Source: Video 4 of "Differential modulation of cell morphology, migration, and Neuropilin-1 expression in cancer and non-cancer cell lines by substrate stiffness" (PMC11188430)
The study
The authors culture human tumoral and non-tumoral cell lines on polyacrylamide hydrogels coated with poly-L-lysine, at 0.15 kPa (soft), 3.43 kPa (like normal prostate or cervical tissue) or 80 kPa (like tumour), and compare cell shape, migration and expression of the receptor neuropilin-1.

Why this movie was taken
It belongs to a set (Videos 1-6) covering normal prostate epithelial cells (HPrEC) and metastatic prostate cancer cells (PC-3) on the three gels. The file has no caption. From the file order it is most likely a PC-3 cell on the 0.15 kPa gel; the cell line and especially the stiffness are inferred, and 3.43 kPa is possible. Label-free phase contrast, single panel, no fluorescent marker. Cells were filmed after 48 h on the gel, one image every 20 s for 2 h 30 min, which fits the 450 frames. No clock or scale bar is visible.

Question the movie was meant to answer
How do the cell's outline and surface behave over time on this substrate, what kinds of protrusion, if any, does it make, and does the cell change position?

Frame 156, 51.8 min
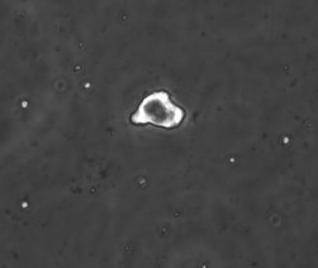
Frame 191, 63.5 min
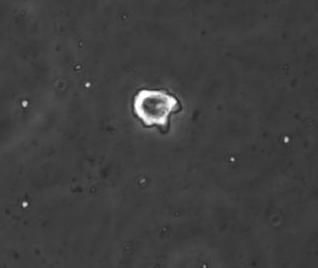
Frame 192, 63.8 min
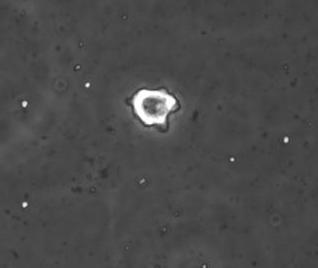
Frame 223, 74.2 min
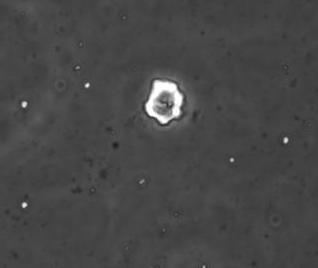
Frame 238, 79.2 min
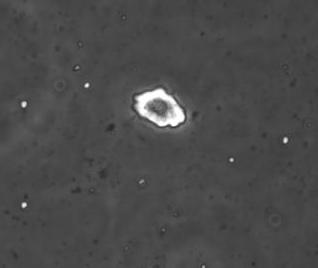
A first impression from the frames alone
A protrusion regrows at a withdrawn site and then serves as a second haul point. Seen: a projection is drawn in by about 65.5 min, a knob regrows there from about 66 min and becomes necked, and its tip stays nearly still from 67.1 to about 72 min. The body advances about two-fifths of a diameter from 70.8 to 74.2 min and covers its site. Inference: a membrane residue or contact left on the gel could both seed the new protrusion and carry load, giving the cell a short spatial memory of where it gripped. The later protrusions switch sides, so this memory may be easily erased.

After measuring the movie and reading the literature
Half-withdrawn cell bulge re-inflates, then cell follows
In one episode in one prostate cancer cell on a very soft gel, a bulge was almost withdrawn, re-inflated from a scrap still attached to the cell, and the cell then moved onto the spot, but the rest of the movie does not show that the cell reliably remembers such spots.

What cannot be tested comes first: phase contrast shows no adhesion, footprint or force. The part of the memory idea that can be tested, regrowth at withdrawn sites above chance, did not pass. What follows is one episode in one cell.

The cell is a PC-3 prostate cancer cell on the softest gel, 0.15 kPa; the supplement lists Video 4 as that. Between about 61 and 74 min it puts out a small projection on its right side, draws it back, puts out a rounded, necked knob in nearly the same place, and moves onto that place.

The sequence is real. Gel beads drift by about a pixel or less, no frames repeat, and the site bore no earlier mark. But 'withdrawn' is too strong. At frames 197-201 a dark scrap remains attached to the cell, and tracking treats scrap and knob as one protrusion from frame 198 to 218. The knob looks like a re-inflation after an unfinished retraction. It matches the scrap but stops a fifth of a cell diameter short of the earlier tip's furthest reach. Its tip holds its x position within a few pixels yet wanders in y as it swells.

The body then advances 16.7 px, 0.44 diameter, between frames 212 and 223, and its edge covers the site, a move at the 95th percentile for this movie. Some of it undoes a leftward shift made while a bulge on the opposite side was inflated; 13-14 px is new ground. A lightly held tip is plausible, but recoil or rolling without load is not excluded.

Movie-wide, new protrusions began within 5 px of a recently withdrawn tip in 4 of 32, 1 of 53 and 5 of 57 cases, by segmentation setting, against 1.5, 2.7 and 3.2 expected; none is significant. A looser nearness appears at two settings and weakens when quickly broken tracks are left out. A large advance followed 2 of 8 long-lived, still-tipped protrusions (p=0.06), 2 of 6 or 1 of 3 at other settings (p=0.02, 0.22). Long-lived tips in general were no steadier on the gel than on the cell. In Video 5, round PC-3 cells protrude repeatedly from one broad sector with little travel.

The paper marks blebs in Figure 3A, but no panel falls in this episode; Figures 4 and 5 plot whole-cell motion, confined on soft gel. Passages read describe neither regrowth nor hauling there. Consecutive blebs and adhesive pulling and footprint memory are known. This is one well-resolved instance of known behaviours; memory is neither excluded nor shown.

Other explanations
1. Gel-bound contact that seeds regrowth and carries load ('spatial memory'), 0.1. FOR: the scrap, steady tip, direction of advance; a second long, still-tipped protrusion (frames 144-151) was also followed by a large advance (24 px). AGAINST: onsets within 5 px of a recently withdrawn tip were 4 of 32, 1 of 53 and 5 of 57 for three segmentation settings, against 1.5, 2.7 and 3.2 expected (p 0.06, 0.94, 0.20); requiring a gap of at least 3 frames gives 3 of 28, 1 of 46, 2 of 53 (p 0.07, 0.87, 0.60). Hauling: large advance after 2 of 8 long still-tipped protrusions (p 0.06), 2 of 6 (p 0.02) or 1 of 3 (p 0.22) by setting; 4 of 8 had any advance.
2. Broad sector bias without gel memory, 0.2; may co-exist. FOR: median distance to a withdrawn tip 14 px against 21-22 px expected at two settings (p 0.003 and below). AGAINST: not at the third (p 0.31), and weaker with a 3-frame gap (p 0.03, 0.14, 0.25), so partly broken tracks.
3. Tip passively still, body moved by left-bulge recoil or rolling, no load at the tip, 0.15. FOR: part of the advance undoes the left shift. AGAINST: the centre passes its earlier position by about 13-14 px. Not excluded.
4. Drift, focus or gel debris: rejected.

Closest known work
Nearest: PMC9337749 (opened by passages), review of blebs: cortex contraction can retract a bleb or drive a consecutive bleb, and cells with adherent protrusions pull themselves forward. Same: likely mechanism of both halves. Left as new: only one filmed instance, on 0.15 kPa gel, of a stub re-inflating with a near-still tip and the body then covering it.
PMC8257581 (opened by passages): cells leave long-lived footprints that draw them back over visited areas. Same: self-made spatial memory. Differs: long recordings and whole-cell paths, not one bulge within about a minute.
PMC4167701 (opened by passages): filopodial adhesions locally restore lamellipodial protrusion-retraction cycles in fibroblasts on soft polyacrylamide. Same: a small contact makes one edge site active on soft gel. Differs: fibronectin, spread cells, imaged integrin.
PMC4773234 (opened by passages): blebs linked to adhesion and migration of mesenchymal precursors; no site re-use seen in those passages.
PMC7614879 (not opened; abstract): retraction fibres as memory of interphase shape in division.
PMC5532237 (not opened; abstract): cell geometry predicts bleb sites, an alternative cause of site re-use.

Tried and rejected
First segmentations followed the halo or missed blebs; a check outlines were better and were used for checks, but become unreliable as the lamp dims after about frame 370. A check included some dim frames and gave a misleading 24% against 6% within 5 px at one setting (p<0.001); with those frames excluded it falls to 4 of 32 (p=0.06). At the widest setting an 8 px limit gives 14 of 57 against 7.5 expected (p=0.01; 9 of 53, p=0.04 with a 3-frame gap), not seen at the other two settings (p 0.29-0.44).
Dark-spot following lost its target when the knob turned bright; not used.
The dark-rim angular map misses bright blebs, including the obvious ones on the left Video 5 cell, so its low recurrence is not evidence of absence.
The dark dot above the cell at frames 203-217 shifts with the cell surface (x about 151-158, then about 166), so it is not a gel-fixed footprint.

